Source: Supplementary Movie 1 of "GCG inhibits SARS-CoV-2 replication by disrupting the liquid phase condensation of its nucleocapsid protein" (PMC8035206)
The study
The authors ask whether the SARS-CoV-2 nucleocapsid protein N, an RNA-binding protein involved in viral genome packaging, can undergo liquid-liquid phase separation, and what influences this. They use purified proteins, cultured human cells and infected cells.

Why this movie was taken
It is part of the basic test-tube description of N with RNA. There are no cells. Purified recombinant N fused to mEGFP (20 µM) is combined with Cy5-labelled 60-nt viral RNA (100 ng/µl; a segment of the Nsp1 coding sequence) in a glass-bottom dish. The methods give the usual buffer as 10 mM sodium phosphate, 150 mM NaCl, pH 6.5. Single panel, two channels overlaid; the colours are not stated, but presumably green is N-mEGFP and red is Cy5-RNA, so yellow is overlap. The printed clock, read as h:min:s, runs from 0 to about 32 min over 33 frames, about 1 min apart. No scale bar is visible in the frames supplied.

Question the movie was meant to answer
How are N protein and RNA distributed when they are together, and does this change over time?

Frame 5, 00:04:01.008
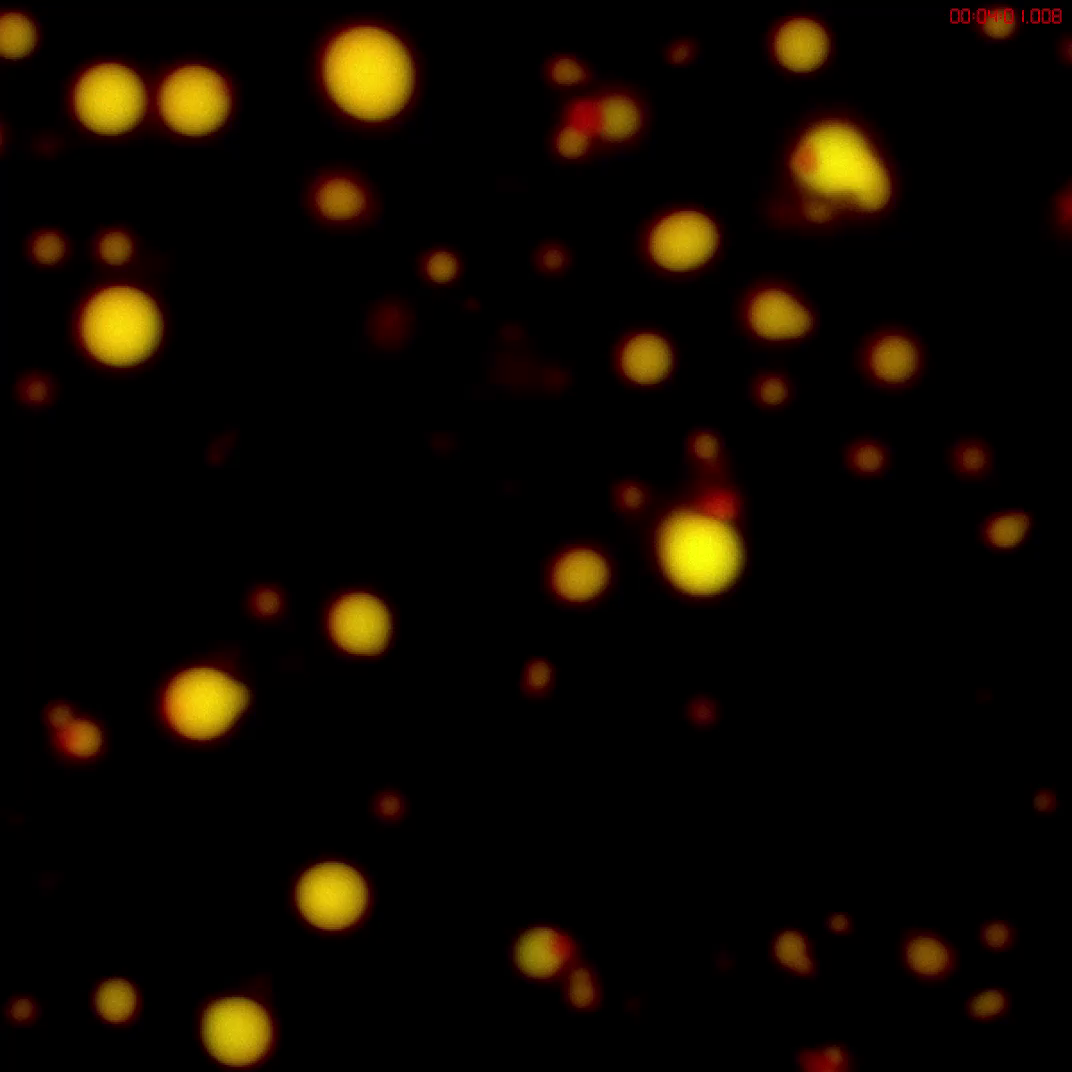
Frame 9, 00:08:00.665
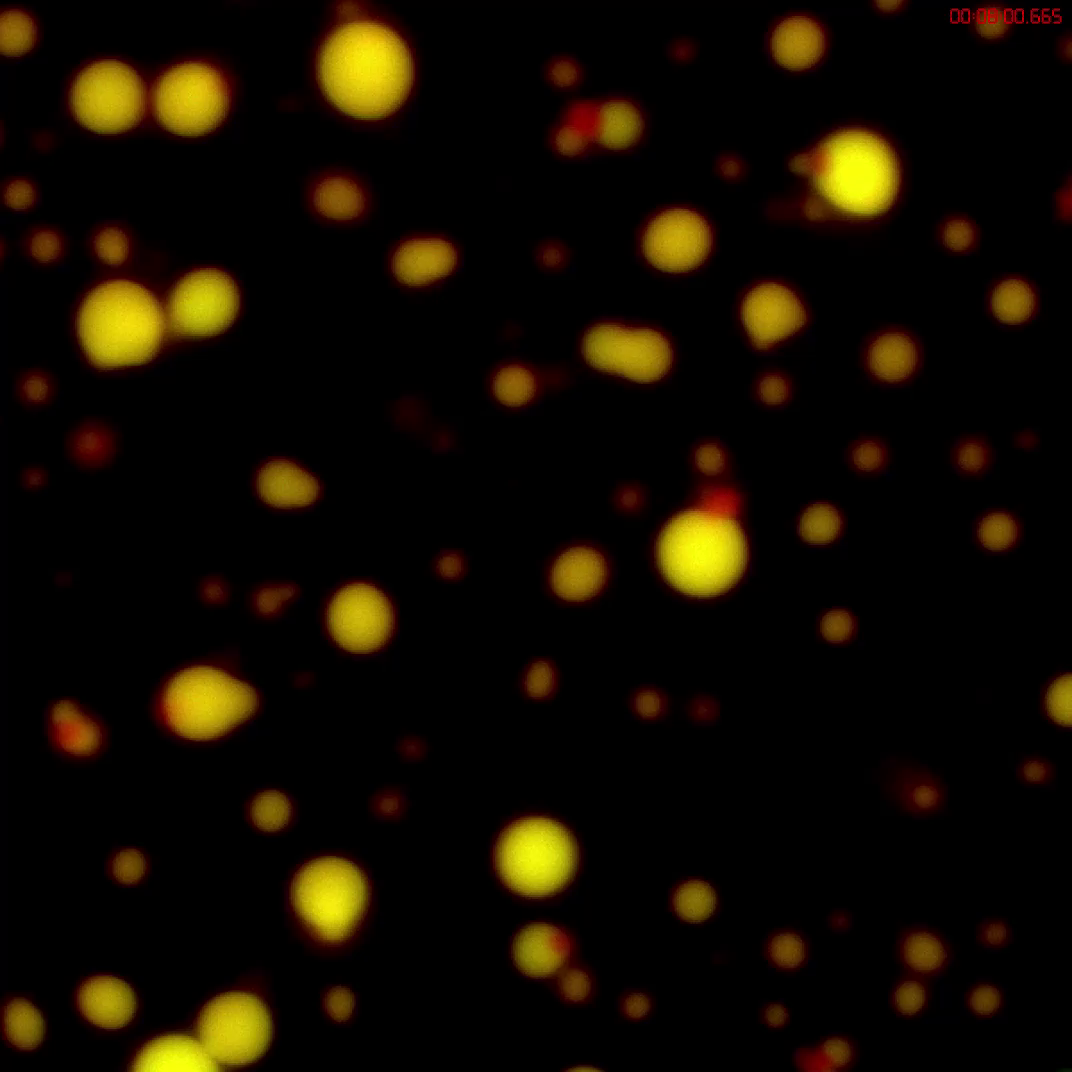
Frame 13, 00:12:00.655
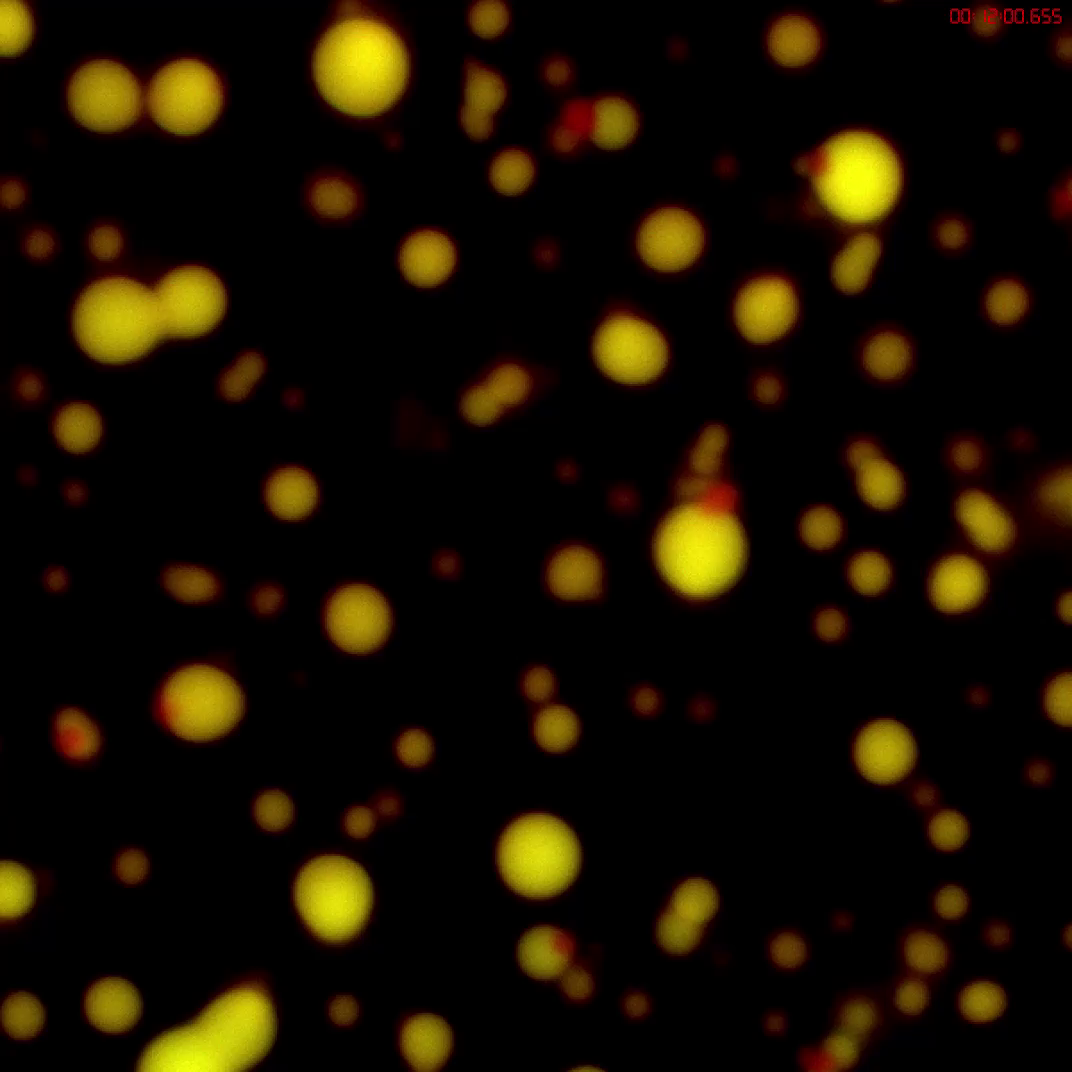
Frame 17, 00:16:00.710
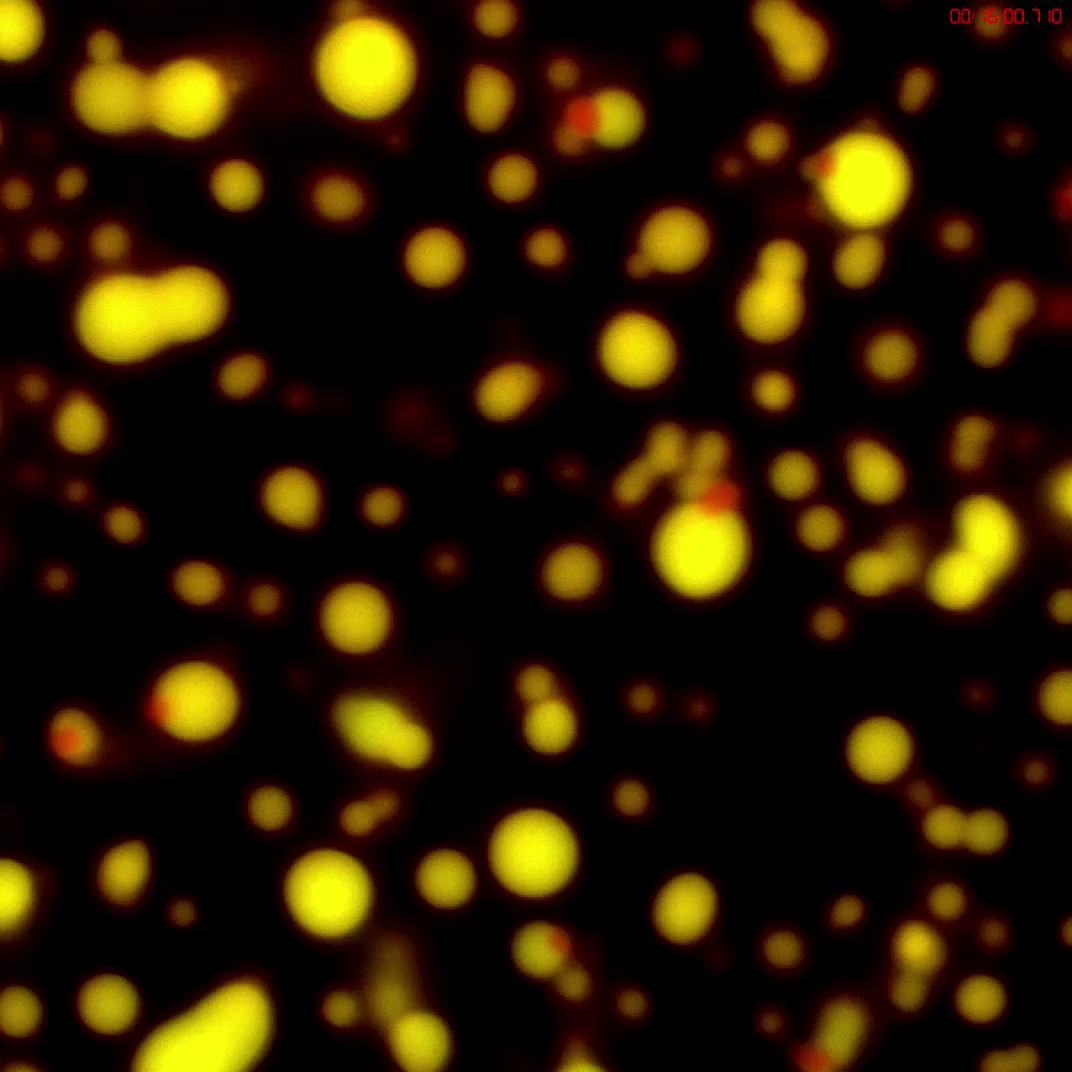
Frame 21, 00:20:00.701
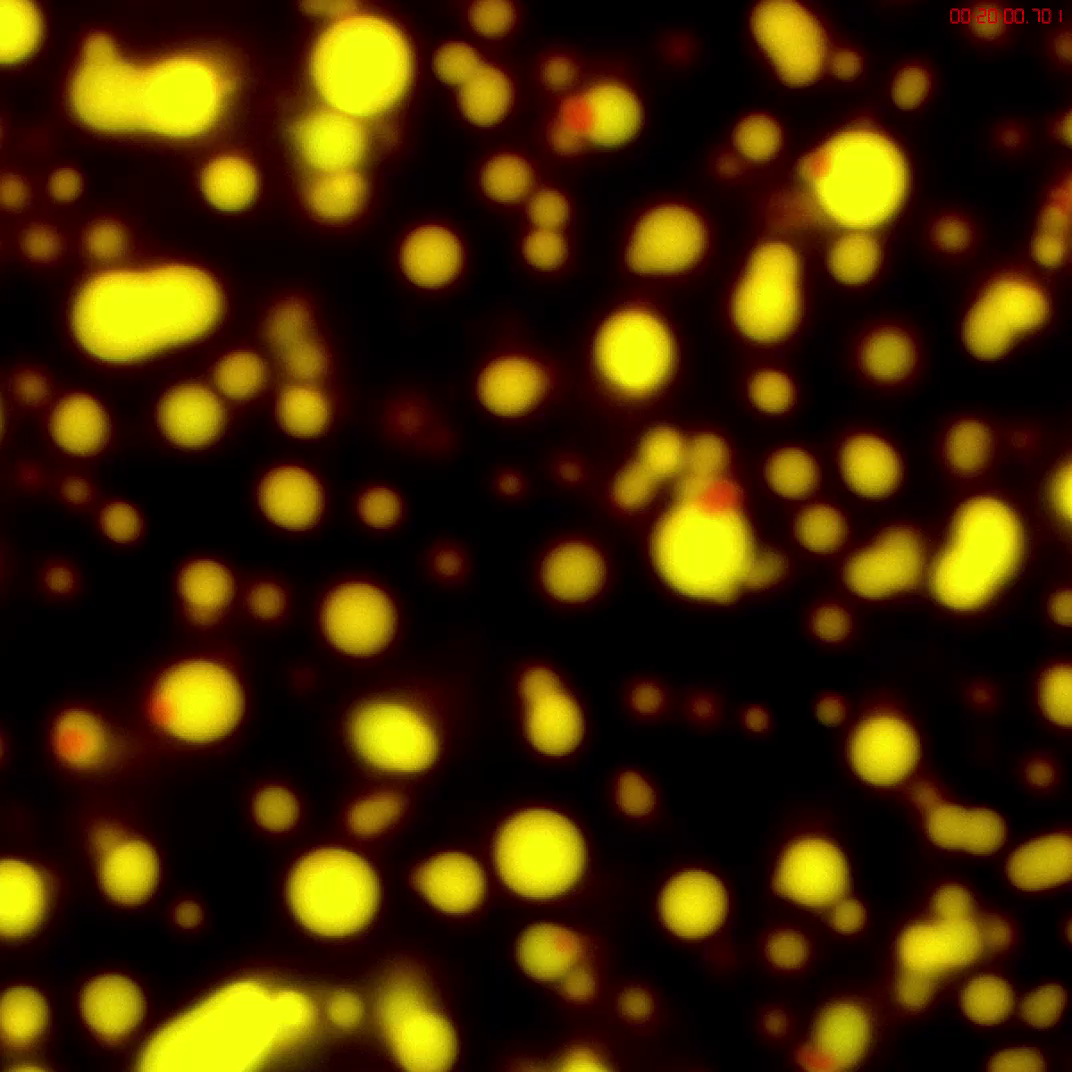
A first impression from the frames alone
N-poor, RNA-dye-bearing bodies are held at condensate edges and wrapped rather than dissolved. The patches persist for up to 29 min, stay at the rims or inside a ring of N, and keep their outline while N-RNA liquid reshapes around them. The central patch looks nearly N-free at first and shows more overlap with N later, as lobes spread beside it. Inference: these may be a second, less fluid state, such as RNA-RNA aggregates or N-RNA complexes with little tagged N, that the liquid wets partially. Slow N entry into the central patch is possible, but out-of-focus N signal and global brightening could create it. Fluorescent contaminants remain possible.

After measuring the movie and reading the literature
Protein-poor red particles stuck to viral protein droplets
In one test-tube movie of coronavirus N protein mixed with dye-labelled RNA, three particles about 2 micrometres wide that glow in the RNA colour but hold little labelled protein stayed against liquid droplets for 28 minutes without visibly mixing in; what they are made of was never tested.

What was not tested comes first: no RNA-only, dye-only, RNase or bleaching test exists for this movie, so what the bodies are made of, and whether they are solid, is open. The strong form also appears in 0 of the 4 other movies opened.

N protein and RNA settle onto the dish as droplets containing both. A few bodies break this rule. Fig. 1c confirms that green is N and red is RNA. On the central droplet a body about 34 pixels across (roughly 2 um, estimated) is dark in the N channel and bright in the RNA channel. Five others were followed. At 4 min four of five measured have an N-to-RNA display ratio of 0.02-0.23 and the fifth 0.63; other droplet interiors have a median of 0.73 and a 1st percentile of 0.45. Channel shift is under one pixel per axis.

Three of six bodies (central, upper, far left) persist. From frame 5 to 33 their N shortfall against the ordinary droplet relation stays level, and their area varies without a clear trend, by up to about half, while droplets fuse and spread beside them. The lower and upper-right bodies lose their shortfall late, overlapped by droplet signal, and the left-rim body gains it as it becomes more exposed. So 'wrapped' is not general.

Whether N enters is unresolved. Raw N signal climbs in the bodies, but ordinary droplets brighten from frame 12 too. The upper body clearly exceeds haze at equal distance only at frame 17 and is level or below from frame 21. The central body exceeds it in seven of eight frames, but lobes adjoin it. Red is no higher than in droplets, so RNA is not shown to be concentrated.

My best explanation, for those three, is discrete non-mixing particles partly wetted by the liquid (65%): RNA or N-RNA aggregates (35%) or dye precipitate or contaminant (30%). Bright field in Fig. 1c hints at refractile particles, at low resolution.

In movie 13 one mildly redder patch deforms a droplet, but is almost ordinary in colour before frame 28. Movie 7, the same recipe, shows red edges late and no strong body. Movie 8, without droplets, shows none, with unknown scaling.

The text read does not mention the bodies, though one is visible in Fig. 1c; Supplementary figures and Figs 2-7 images were not viewed. The nearest opened paper, PMC8553124, reports solid-like N-RNA condensates. N-poor bodies on N droplets would be the new part, if they are not contaminants.

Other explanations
The main explanation holds 65% (35 aggregate + 30 contaminant). The rest:
1. Dye precipitate or contaminant (the 30% above). For: few bodies, varied shortfall, none of the strong form in 4 of 4 other movies. Against: their red level matches droplets and rises with them, though global brightening does that too.
2. A second liquid phase poor in N: 10%. Against: no coalescence between bodies seen; few bodies. For: size was held only to within 40-55%, and the lower and upper-right bodies fade.
3. Out-of-focus or differently focused droplets, since red rims are broader than green: 10% for the three best bodies, more for the other three. Against: sharp N hole, and R of 147-157 predicts G of about 115-126 on the droplet line, yet G is 3-34.
4. Dark or absorbed GFP, so that N is present but unseen: 10%. Not tested; the shortfall is in fluorescence, not in protein.
5. Other, including channel misregistration or motion between channels: 5%; shift under 1 px per axis and bodies persist, so it is unlikely here.
Dye bleaching with time in view could explain redder newcomers in movies 7 and 13, but not G near zero on arrival in movie 1.

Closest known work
Nearest opened: PMC8553124 (passages): N makes asymmetric, solid-like, non-relaxing condensates with long viral or base-pairing RNA, and the RNAs tested made none without N. Same: a non-liquid state in N-RNA mixes. Left as new: N-poor bodies on N-RNA droplets with a 60-nt RNA, if they are not contaminants. Its no-RNA-only result, with other RNAs, counts against pure RNA aggregates.
PMC7820290 (passages): N+RNA and N+M in mutually exclusive subdomains, including shells. Differs: needs M, and both parts contain N.
PMC8238508 (passages): less dynamic RNA-bearing MEG-3 condensates on the surface of PGL liquid. Same: a less fluid RNA-bearing body on a liquid. Differs: other system, second protein.
Abstract only, not opened: PMC7007223, PMC9371935 and PMC10605006.
Five searches gave no report of N-poor RNA-dye bodies held on N droplets.

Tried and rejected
First red-body detector with G<0.72R picked up droplet rims and dim droplets and was dropped. Fixed reference points for ordinary droplets missed them and were replaced by 33 tracked droplets. The left-rim start was wrong in checks and was re-placed; its a check rows are void and its a check rows count only from about f25. Upper-right haze fits mostly fall inside the droplet and are not used. Circle fits for the central droplet grow to take in lobes (f29 places the body at the edge), so the haze test there is weak. Fixed-threshold areas shrink with haze, so the shortfall-based area was used; it assumes a linear G-versus-R line capped at 255. Patch tracking in movie 13 jumped at f16 and f26. N entry is left unresolved. A claim for all bodies was narrowed to 3 of 6.

